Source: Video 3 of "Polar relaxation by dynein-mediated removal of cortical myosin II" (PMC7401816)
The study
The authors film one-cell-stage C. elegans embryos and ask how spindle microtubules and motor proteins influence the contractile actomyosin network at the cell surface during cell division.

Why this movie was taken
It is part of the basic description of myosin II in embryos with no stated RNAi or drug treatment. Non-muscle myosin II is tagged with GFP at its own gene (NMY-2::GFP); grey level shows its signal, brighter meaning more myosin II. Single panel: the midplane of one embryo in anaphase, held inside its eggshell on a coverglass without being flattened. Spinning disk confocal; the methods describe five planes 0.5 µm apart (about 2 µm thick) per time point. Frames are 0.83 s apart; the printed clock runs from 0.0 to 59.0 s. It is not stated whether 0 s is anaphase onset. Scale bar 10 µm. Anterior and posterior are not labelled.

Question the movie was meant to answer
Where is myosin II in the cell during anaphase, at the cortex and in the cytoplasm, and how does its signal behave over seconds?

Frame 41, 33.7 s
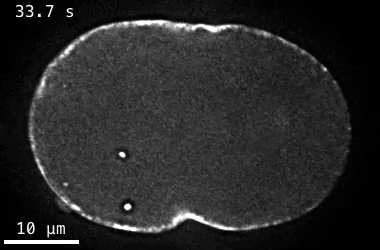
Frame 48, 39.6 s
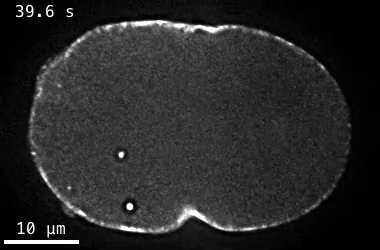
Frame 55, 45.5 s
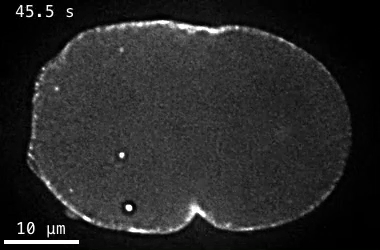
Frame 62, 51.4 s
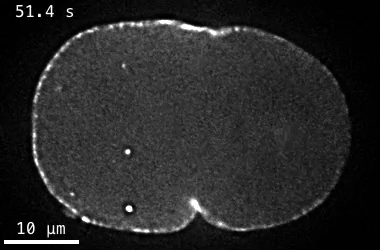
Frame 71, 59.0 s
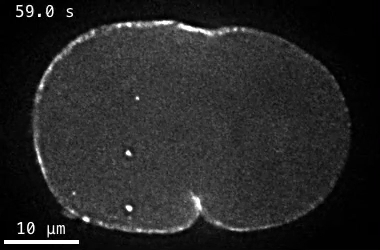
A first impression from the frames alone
Near 47 s, cortical flow, outer-notch deepening and the anterior bulges all seem to stop or reverse together. Seen: a bright cortical myosin patch on the anterior flank moves toward the leading furrow by very roughly 2 µm between about 32 and 47 s. A second patch behind it also advances, then holds nearly the same place from about 47 s to the end. Over the same few seconds the outer notch stops deepening, the furrow tip starts to narrow and lengthen, and the anterior corners retract. Inference: the embryo may switch from pulling surface into the furrow to pressing the furrow faces together, which would stop flow from the flank and relieve pressure at the pole. Cortical flow toward the furrow is known. The abrupt joint switch is not explained by the background, but one embryo cannot separate cause from coincidence.

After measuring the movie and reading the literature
Furrow-side surface slows as pole bulges retract
In one dividing worm embryo, surface myosin sliding toward the furrow slowed, with one patch stalling, within a few seconds of bulges at the front end starting to shrink, while the inner tip of the furrow kept cutting inward.

What cannot be tested comes first. The finding rests on one embryo in one section, with no membrane marker, and no second untreated movie could be measured. Cause and mechanism are untested.

During the first division, cortical myosin slides toward the furrow. The first reader saw the slide, notch deepening and anterior bulging stop together near 47 s and suggested that furrow faces pressing together were the switch.

The slowing is real. The rear bright patch moves at 0.14 µm/s and stalls at 44.5 s, confirmed by tracking that uses no outline. Front patch edges slow three- to four-fold at 47-49 s. Relative to the furrow, which itself moves backward, their approach nearly ends. But it is not a single switch. Two tracked features stall, most of the anterior flank slows and continues, and three of three posterior features appear to speed up, weakly. The outer notch flattens from about 46 s and becomes shallower after 54 s, while the inner tip continues at 0.10 then 0.08 µm/s without a convincing break. Breakpoints span 42-52 s.

In this embryo the order runs mostly from pole to furrow: upper bulge peak 42 s, lower peak and rear stall 44-45 s, front slowing and seam lengthening later. That is the main evidence against face closure as the trigger. A notch that flattens while the tip advances is expected when two faces meet.

I first thought that the bulge stretches its cortex and then drags the flank back. A cleaner outline weakens this. One pair of marks across the lower bulge widens by 1.2 µm and closes by 1.1 µm; an overlapping pair widens but does not close, the upper bulge closes little, and pairs elsewhere change by similar amounts. The link between bulge and flank is therefore a correlation in time.

Other movies do not settle it. In lin-5(RNAi) (V5) an anterior bulge falls about 10 s after the seam forms, the opposite order, which favours the first reader; dhc-1(RNAi) (V4) has no comparable bulge. V2 is too noisy and V8 was only viewed.

The source paper uses this recording for cytoplasmic particles; its flow maps are averaged over embryos. Polar expansion feeding the ring, with rupture-repair or blebs suggested, is known (PMC6063732), as is polar blebbing during flow in compressed embryos (PMC6803361). What remains is a timed single example, of low to modest interest.

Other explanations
(1) First reader's switch, face apposition stops flow and relieves the pole (~15%). For: close timing; near-zero approach in the furrow frame; in V5 the seam forms before the bulge falls. Against: in this embryo bulge peaks and the rear stall precede most seam lengthening; tip speed is unchanged; several patches continue in the image frame. Face apposition cannot be seen without a membrane marker. (2) Coincidence of normal bulge retraction, seam formation and slowing flow (~25%). For: breakpoints spread over ~10 s; N = 1; mark-pair changes near background. (3) Shift of the equator or whole embryo (~15%, contributor): notch moves ~10 px posteriorly while posterior flow is slow; but a cytoplasmic particle moves only ~2-3 px. (4) Cortex leaving the section, focus, bleaching, compression: the rear patch stays visible and trackable to the end, against the patch leaving the section; rotation of cortex out of plane is not excluded.

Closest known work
Nearest, opened: PMC6063732 (Khaliullin 2018, passages): same division; polar cortex expands under ring tension and cortex flows continuously into the ring; discusses rupture and repair or blebs as a route for polar expansion. Different: averaged maps, no single bulge timed against patch movement. PMC6803361 (Singh 2019, passages): polar blebbing at the same time as NMY-2 flow in compressed embryos. Different: loaded embryos. PMC10709429 (passages): obstructed flow and asymmetric ring closure. Source paper PMC7401816 opened. PMC5117871 and PMC12013513 seen only as abstracts. Sedzinski 2011 (polar blebs release pressure) known only through citations; not opened. Left as new: only the seconds-scale timing in one uncompressed embryo.

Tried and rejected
The claim in my first draft of a ~2.7 µm stretch and ~1 µm slide-back of the whole furrow-facing side: withdrawn after the clean-outline test. In a check itself the mark at -10.2 µm did not slide back and -5.5 moved only 0.2-0.3 µm. First contour gave a false notch drop at frame 61. PIV windows with low correlation not used. V2 kymograph failed and is not negative evidence. V5 tip fit is unstable because the bright component breaks up; V5 flow was on the flank opposite its bulge, so it does not test coupling.

